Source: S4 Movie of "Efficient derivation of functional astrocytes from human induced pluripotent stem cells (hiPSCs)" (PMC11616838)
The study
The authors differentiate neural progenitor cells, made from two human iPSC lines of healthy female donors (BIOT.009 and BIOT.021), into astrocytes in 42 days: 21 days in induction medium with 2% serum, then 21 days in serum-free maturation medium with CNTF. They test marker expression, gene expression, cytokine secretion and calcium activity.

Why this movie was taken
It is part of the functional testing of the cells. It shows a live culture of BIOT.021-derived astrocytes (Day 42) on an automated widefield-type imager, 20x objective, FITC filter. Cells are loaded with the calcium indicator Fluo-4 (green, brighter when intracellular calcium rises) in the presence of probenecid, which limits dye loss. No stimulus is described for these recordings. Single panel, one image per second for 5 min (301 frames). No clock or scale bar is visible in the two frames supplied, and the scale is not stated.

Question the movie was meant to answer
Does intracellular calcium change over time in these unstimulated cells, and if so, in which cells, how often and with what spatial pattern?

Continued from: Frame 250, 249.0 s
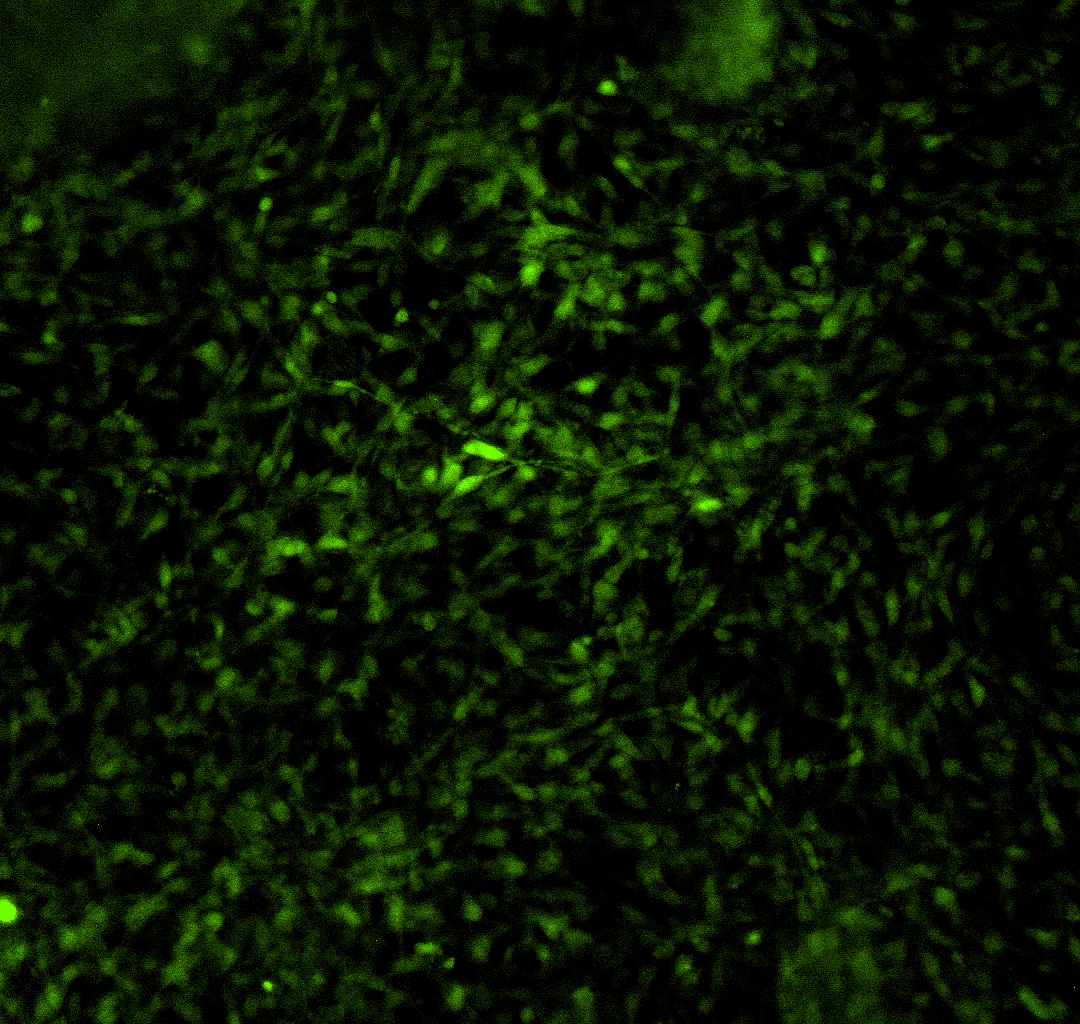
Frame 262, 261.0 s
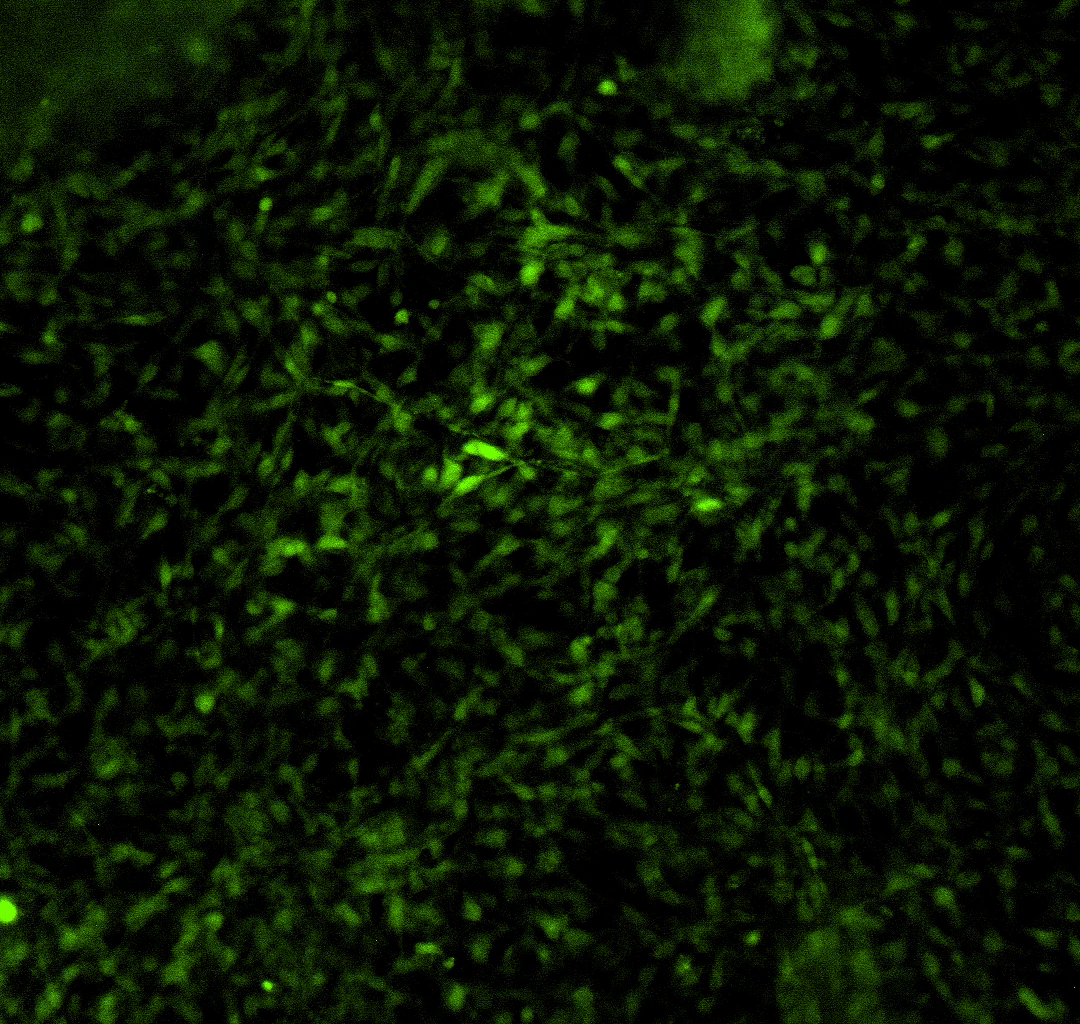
The rounded astrocyte below and to one side of the two short bright cells starts a third spontaneous calcium rise, after peaks near 75 and 177 s. It is close to its resting Fluo-4 level through about 252 s, becomes modestly bright by 257 s and strengthens steeply to stand out at 261 s. It stays in place while most of the sheet holds steady, so a focus shift is unlikely. The gradual start and steeper climb fit IP3-receptor release amplified by calcium itself, though membrane entry is possible.

The neighbour touching it, which peaked near 243 s, weakens from 249 to 261 s as this one rises. IP3 or ATP passing between them could explain that order. But the rounded cell fired twice before with that neighbour silent, and the present rise comes about when its own rhythm of 90 to 100 s predicts, so it does not need a trigger.

The cell where the pair's processes converge now loses much of its rise, as pumps clear it, and the outer small cell does the same. The cell wedged beside the pair stays moderately high, so entry or repeated release probably continues there.

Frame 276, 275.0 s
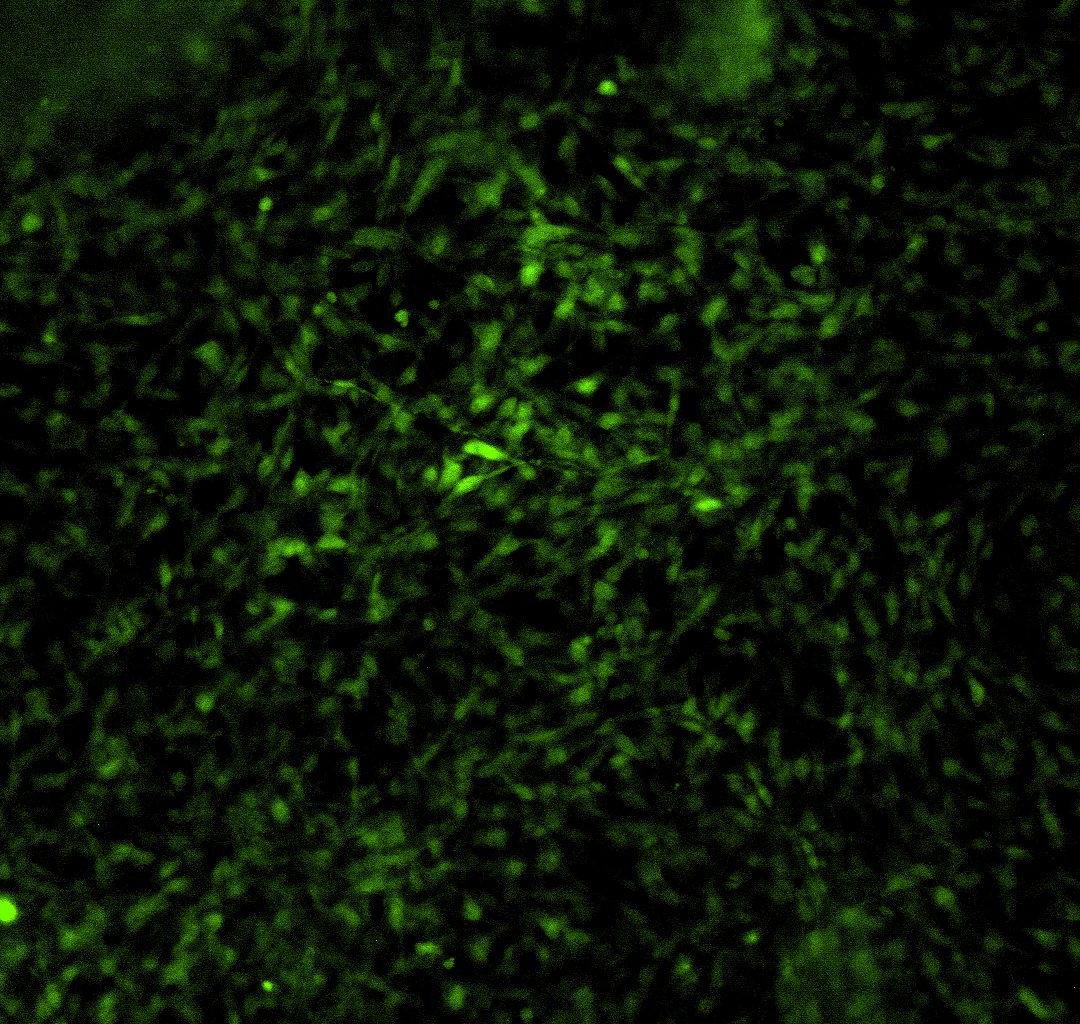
The rounded astrocyte below and to one side of the two short bright cells passes the peak of its third transient. Its Fluo-4 signal is highest near 264 s, about 87 s after the second peak, and by 275 s has lost almost half of its rise. Quick onset and slower fall again fit probable IP3-receptor release followed by SERCA and plasma-membrane pump clearance, and the regular spacing fits store refilling between discharges.

The two cells just above the two short bright cells rise again as well. One, which had peaked near 44 and 125 s, peaks at about 265 s and is fading by 275 s; the other, active near 54 and 159 s, peaks at about 269 s and remains high. The rounded cell far down the sheet, last active near 199 s, jumps again at 273 to 274 s. Most cells between these sites hold steady, with no ordered spread, so each probably follows its own cycle.

The cell where the pair's processes converge is close to where it was before its rise. The cell wedged beside the pair stays raised, suggesting that calcium entry or repeated release still offsets pumping.

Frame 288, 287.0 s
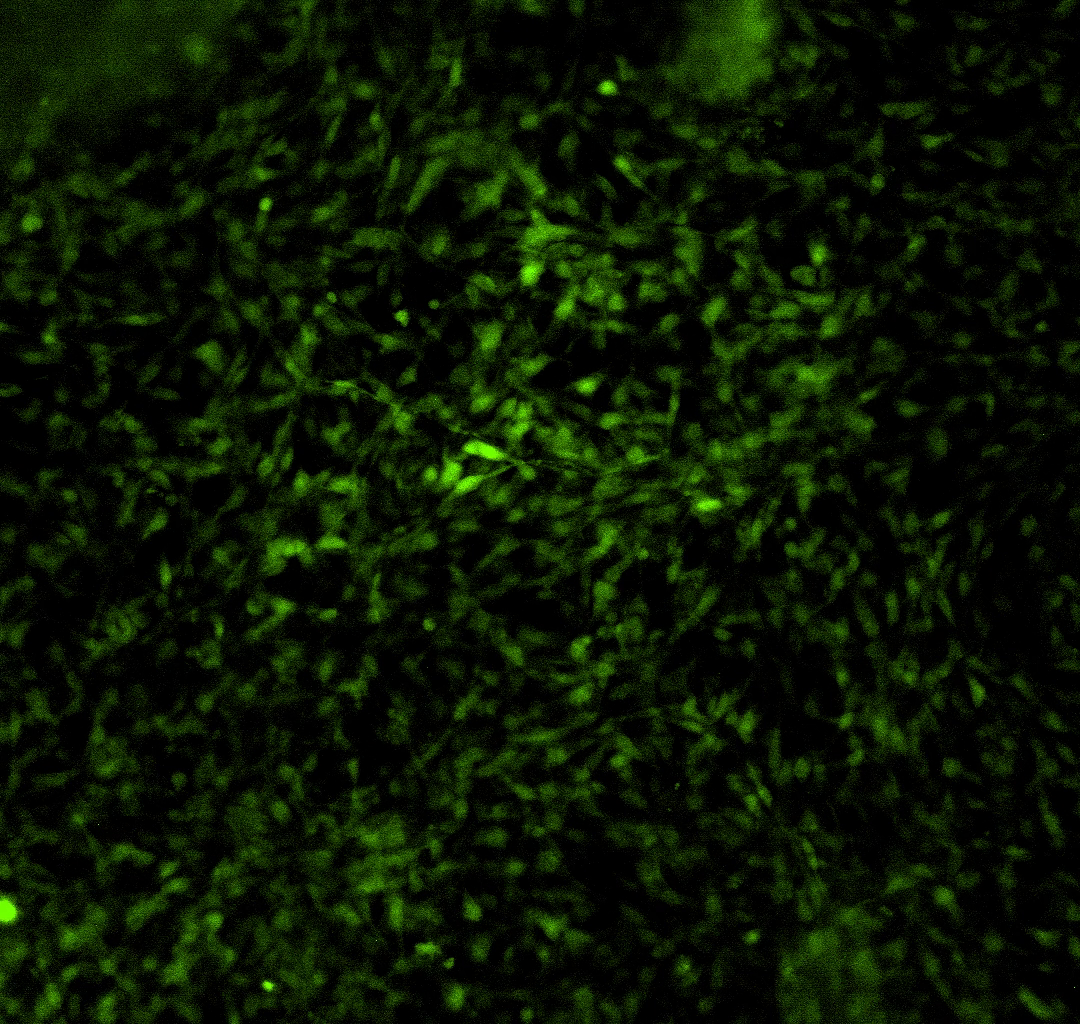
Several astrocytes clear calcium while a familiar oscillator fires again. The rounded cell that peaked near 264 s is close to rest by 287 s, and one of the two cells just above the two short bright cells has lost most of its rise. The other of these two clears more slowly, holding a shoulder to 287 s. The rounded cell farther down the sheet, which jumped at 273 to 274 s, falls but stays somewhat raised. SERCA and plasma-membrane pumps probably end these transients at different rates, perhaps because some cells still admit or release calcium.

Beyond the tips of the bright pair's processes, the broad hazy cell brightens for the sixth time, peaking at 287 s after intervals of roughly 40 to 60 s. Its whole outline rises around the same dark spot each time, so it is probably one flat, spread cell rather than a group.

The small cell where the pair's processes converge shows no clear change. The wedged cell beside the pair keeps its raised level, and no wave joins these sites.

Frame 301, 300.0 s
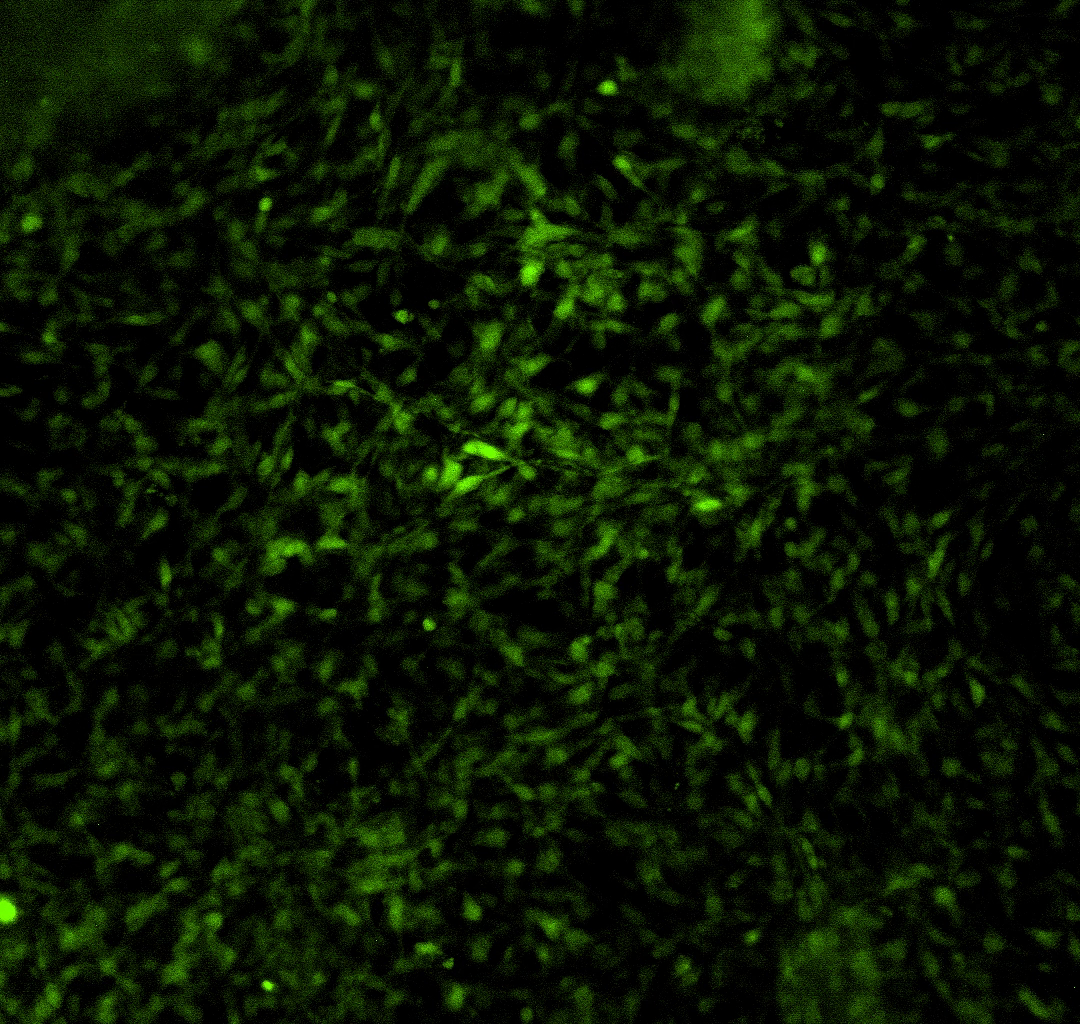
The broad hazy cell beyond the tips of the bright pair's processes clears most of its sixth calcium peak within about 3 s, then holds a lower shoulder to about 298 s and is fading at 300 s. The same fast peak and slow shoulder followed its earlier transients, as if brief store release were followed by smaller releases or entry before the pumps finish. Other cells are mid-cycle as recording stops: the isolated cell below the bright pair climbs steeply, and another cell beyond the pair's processes peaks near 293 s.

The wedged cell stays raised to the end, about two minutes after it began its second rise. Continued entry or repeated release could sustain this, but so could lasting calcium overload in a stressed cell.

Over five minutes, unstimulated calcium changes in many scattered cells, roughly a tenth of the sheet with large rises and perhaps more with weak ones. Most rises last about 20 to 35 s at half height, and the most active cells repeat them, commonly every 90 to 120 s. No wave or synchrony appears. Neither the calcium source nor gap-junction coupling can be settled without blockers or a stimulus.

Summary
These iPSC-derived astrocytes form a dense sheet in which pumps presumably hold cytosolic calcium low, yet many scattered cells raise calcium on their own. In a typical cell the Fluo-4 signal climbs, sometimes from a slow foot, then falls, probably through IP3-receptor release followed by SERCA and plasma-membrane pump clearance. Calcium entry could look the same.

Activity runs through the whole recording. One rounded cell fires at about 75, 177 and 264 s, tripling its signal, and a broad, flat cell beyond the bright pair's processes fires six times, at about 25, 67, 122, 182, 230 and 287 s. A crescent-shaped cell flashes for only a few seconds at 15, 131 and 170 s. Large rises become more frequent, from about 10 to 16 per 30 s between 30 and 180 s to over 20 between 180 and 270 s, though slightly sharper focus may help detection late on. A cell wedged beside the bright elongated pair rises from about 175 s, peaks near 209 s and stays raised to the end. The pair itself holds nearly steady, favouring heavy dye loading or thick bodies, but its upper cell is at the top of the recorded range.

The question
Yes, intracellular calcium changes without a described stimulus. Of roughly 890 cell-sized spots, about 100 (11%) show at least one rise of 50% or more, and about 30 show two or more. A looser criterion gives about a third, but with many false counts. Rises last about 20 to 35 s at half height, and cells with repeated large rises fire commonly every 90 to 120 s. Active cells are spread across the sheet. Neighbours within about two cell widths fire within 10 s of each other no more often than chance (30 pairs, about 32 expected), so no wave or synchrony is detected.

The counts are approximate: spots are not fully separated cells, Fluo-4 is not ratiometric, and blur, dye loss and display clipping hide some events. One field cannot represent the line.

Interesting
1. Some cells are oscillators with their own period: about 50 s in the flat cell, about 90 to 100 s in the rounded one. Store refilling or slow IP3 turnover may set the pace. The repetition is certain, the mechanism is not. Blocking SERCA, IP3 receptors or store-operated entry in turn would separate these.

2. Rises do not spread through a crowded sheet. Coupling may be weak, or release too small to recruit neighbours. In other cells probenecid inhibits pannexin-1 and reduces ATP release [PMC3444318], and it directly blocks human P2X7 [PMC3966854], so the recording conditions might suppress spread. One neighbour pair fired in order, at 243 and 264 s, but the second cell had fired twice before with the first silent. I am fairly confident that no large wave occurs, but unsure why. Focal ATP, dye-coupling assays and recordings without probenecid would test this.

3. The crescent-shaped cell's rises last about 3 to 6 s, against half a minute in most cells. It might be an immature or neuron-like cell using voltage-gated entry. The speed is certain, the identity is a guess. Tetrodotoxin or calcium-channel block, then marker staining of the same field, would test it.

